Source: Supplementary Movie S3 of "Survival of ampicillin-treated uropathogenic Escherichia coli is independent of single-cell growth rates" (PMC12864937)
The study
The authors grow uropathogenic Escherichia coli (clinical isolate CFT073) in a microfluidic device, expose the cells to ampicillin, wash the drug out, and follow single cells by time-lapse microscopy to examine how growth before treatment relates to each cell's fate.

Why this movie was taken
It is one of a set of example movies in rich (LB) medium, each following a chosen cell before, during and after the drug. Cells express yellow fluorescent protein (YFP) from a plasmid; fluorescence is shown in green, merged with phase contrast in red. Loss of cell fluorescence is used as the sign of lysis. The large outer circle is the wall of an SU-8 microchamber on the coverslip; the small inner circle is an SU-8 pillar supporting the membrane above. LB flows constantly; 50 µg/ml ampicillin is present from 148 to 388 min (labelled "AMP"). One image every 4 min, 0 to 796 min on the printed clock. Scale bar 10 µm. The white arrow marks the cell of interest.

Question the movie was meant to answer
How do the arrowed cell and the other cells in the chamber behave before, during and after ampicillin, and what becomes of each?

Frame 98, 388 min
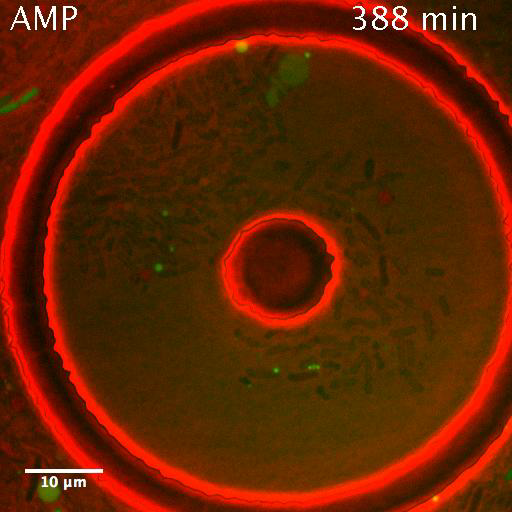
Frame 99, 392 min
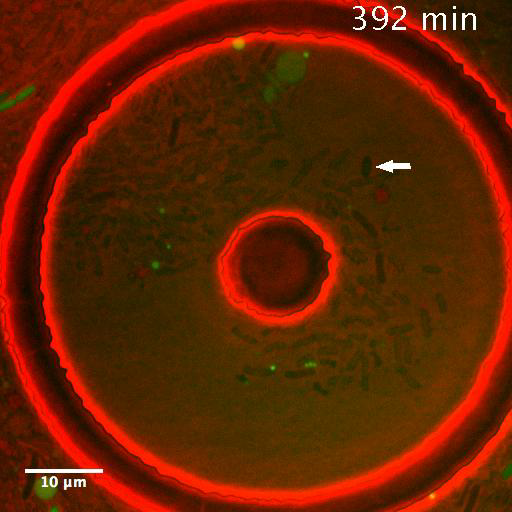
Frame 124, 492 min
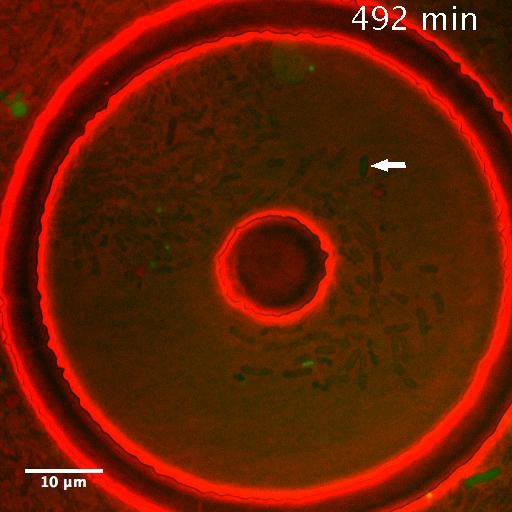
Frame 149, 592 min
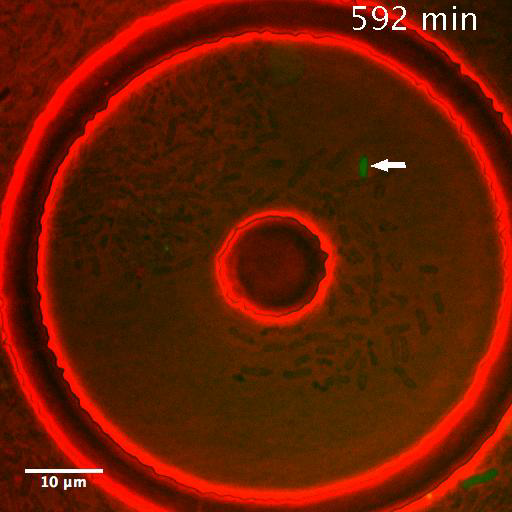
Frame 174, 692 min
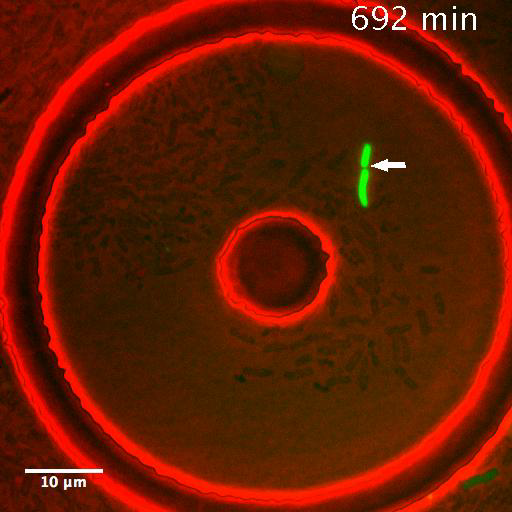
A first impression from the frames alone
Waking is staged: YFP production starts about 100 min before clear elongation, and elongation accelerates before the first, uneven division. Seen: YFP is a trace near 490 min and clear by 528 min, while length is still about 2.5 µm at 592 min. Length then reaches 3.2 µm at 624, 4.4 at 656 and 6.1 at 676 min, with daughters separate by 684. YFP maturation delay would put synthesis even earlier. Inference: transcription and translation restart well before net wall growth, perhaps because ribosome capacity, ATP or fresh penicillin-binding proteins must be rebuilt first. The order is visible; the limiting step is not.

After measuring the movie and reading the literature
Waking bacterium lights up before it visibly lengthens
After ampicillin was washed away, one previously non-growing E. coli cell made much fluorescent protein for over an hour while its length changed little, then lengthened faster and faster and divided unevenly; a second such cell, in another medium, did not show this order.

Limits first: this is one cell. The one other usable waker, in M9 (S8), does not show the delay, and no undrugged waker or plasmid-copy control exists in the movies opened.

The arrowed cell is a non-growing, almost YFP-free bacterium that outlives ampicillin and refounds the chamber. The first reader said it makes YFP well before it clearly lengthens, then lengthens ever faster and divides unevenly. The pixels support that description.

After registration, the cell starts darker than the glowing medium, rises off that baseline by about 440 min and is clearly positive by 460-488 min. Ghosts do not brighten and medium glow is falling. The deficit was already shrinking during drug, so 440 min is when YFP becomes detectable, not when it begins. Half-maximum phase length stays 2.5-2.7 µm from washout to 592 min; YFP-edge length is 2.1-2.2 µm at 536-568 min, 2.5 at 592, 3.5 at 640 and 6.2 at 680. Daughters are about 2.7 and 4.3 µm and both divide again.

Against a true no-growth phase, YFP-edge length gains about 16% between 536 and 592 min, and the paper's trace that appears to be this cell creeps about 20% from 400 to 580 min. Yet by 592 min the cell holds about 70% of the YFP of growing neighbours and later overshoots them more than twofold. Growth at a normal YFP share would need about threefold enlargement, so YFP synthesis outran elongation here. The order is fast YFP synthesis with slow growth, then fast growth.

The cause is untested. YFP sits on a plasmid with a strong promoter, so its rise need not mirror general protein synthesis. The cell was arrested for 148 min in LB before drug, so its lag need not reflect ampicillin damage. Nothing tests ribosomes, ATP or penicillin-binding proteins.

In S8, YFP total is flat to 540 min and then rises with length within 20 min. That cell already held YFP, so it restricts the claim rather than refuting this cell. S1, S4, S9 and S10 could not test it.

Fig 2a plots size, late acceleration and uneven division; lag is reported in the text. I found no YFP-versus-size analysis, but Figs S2 and S8 were read only as legends. Nearest known result: PMC3918108, reporters rising exponentially before biomass. PMC8858994 argues against rebuilding translational capacity. I judge it a real new case, n = 1, of a known kind.

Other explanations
1. Plasmid or promoter effect (pZA32 copy number or promoter activity high in a stalled cell) rather than general protein synthesis: about 20%; may combine with the best explanation. For: overshoot above twice the growing-cell level. Copy number not measured, so not excluded.
2. Detection sensitivity only (slow simultaneous growth, YFP merely more visible): about 15%. For: near-zero baseline, length creep before 592 min, S8. Against: YFP reached about 70% of growing-cell level with little added size.
3. Brightening of old YFP (pH, maturation) or uptake from lysed neighbours: about 4%. Against: medium glow falls while the cell rises, ghosts do not brighten, the rise is large and sustained; could contribute to the first trace.
4. Display, focus or compression artefact: about 1%. Background and ghosts steady; the field jump is earlier.
5. Ampicillin-specific repair (penicillin-binding proteins, ATP, ribosomes): untested. The cell was already arrested 148 min in LB before drug, so lag from thawed stock or another earlier injury is equally open (inference).

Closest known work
Nearest: PMC3918108 (opened in passages): E. coli lag1 with exponential rise of selected reporters and no measurable biomass growth, then lag2 with growth before division. Same: reporter rises before size. Differs: starved population, flow cytometry, arabinose genes; most promoters silent in lag1, and no lag1 in richer medium. Left as new: one ampicillin survivor in LB with a plasmid strong-promoter YFP.
PMC8858994 (opened in passages): delayed single-cell regrowth follows chaperone and DNA-repair upregulation; it argues against a need to boot up translational or envelope capacity. Same: expression before regrowth. Differs: stationary phase, no drug; weighs against the reader's limiting step.
PMC10090945 (opened in passages): ampicillin persister resuscitation with uneven partitioning into healthy and defective daughters. Differs: here both daughters divide; no reporter-before-elongation measurement in the passages read.
PMC8407246 (not opened; abstract): low but widespread protein synthesis in hipA persisters; bulk proteomics.

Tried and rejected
YFP-edge length before about 530 min: too faint against the glowing medium. Phase-edge fit at 600-630 min: biased by the ghost at the lower pole. Phase darkness as mass: colour leak not excluded. S4 YFP box was not centred well enough; not used. S9 lineage too crowded to follow. Fig 2a file not on disk, values read by eye. YFP above about 656 min is clipped, so late synthesis rate cannot be computed. General claim that waking is staged: dropped, because S8 does not show it.

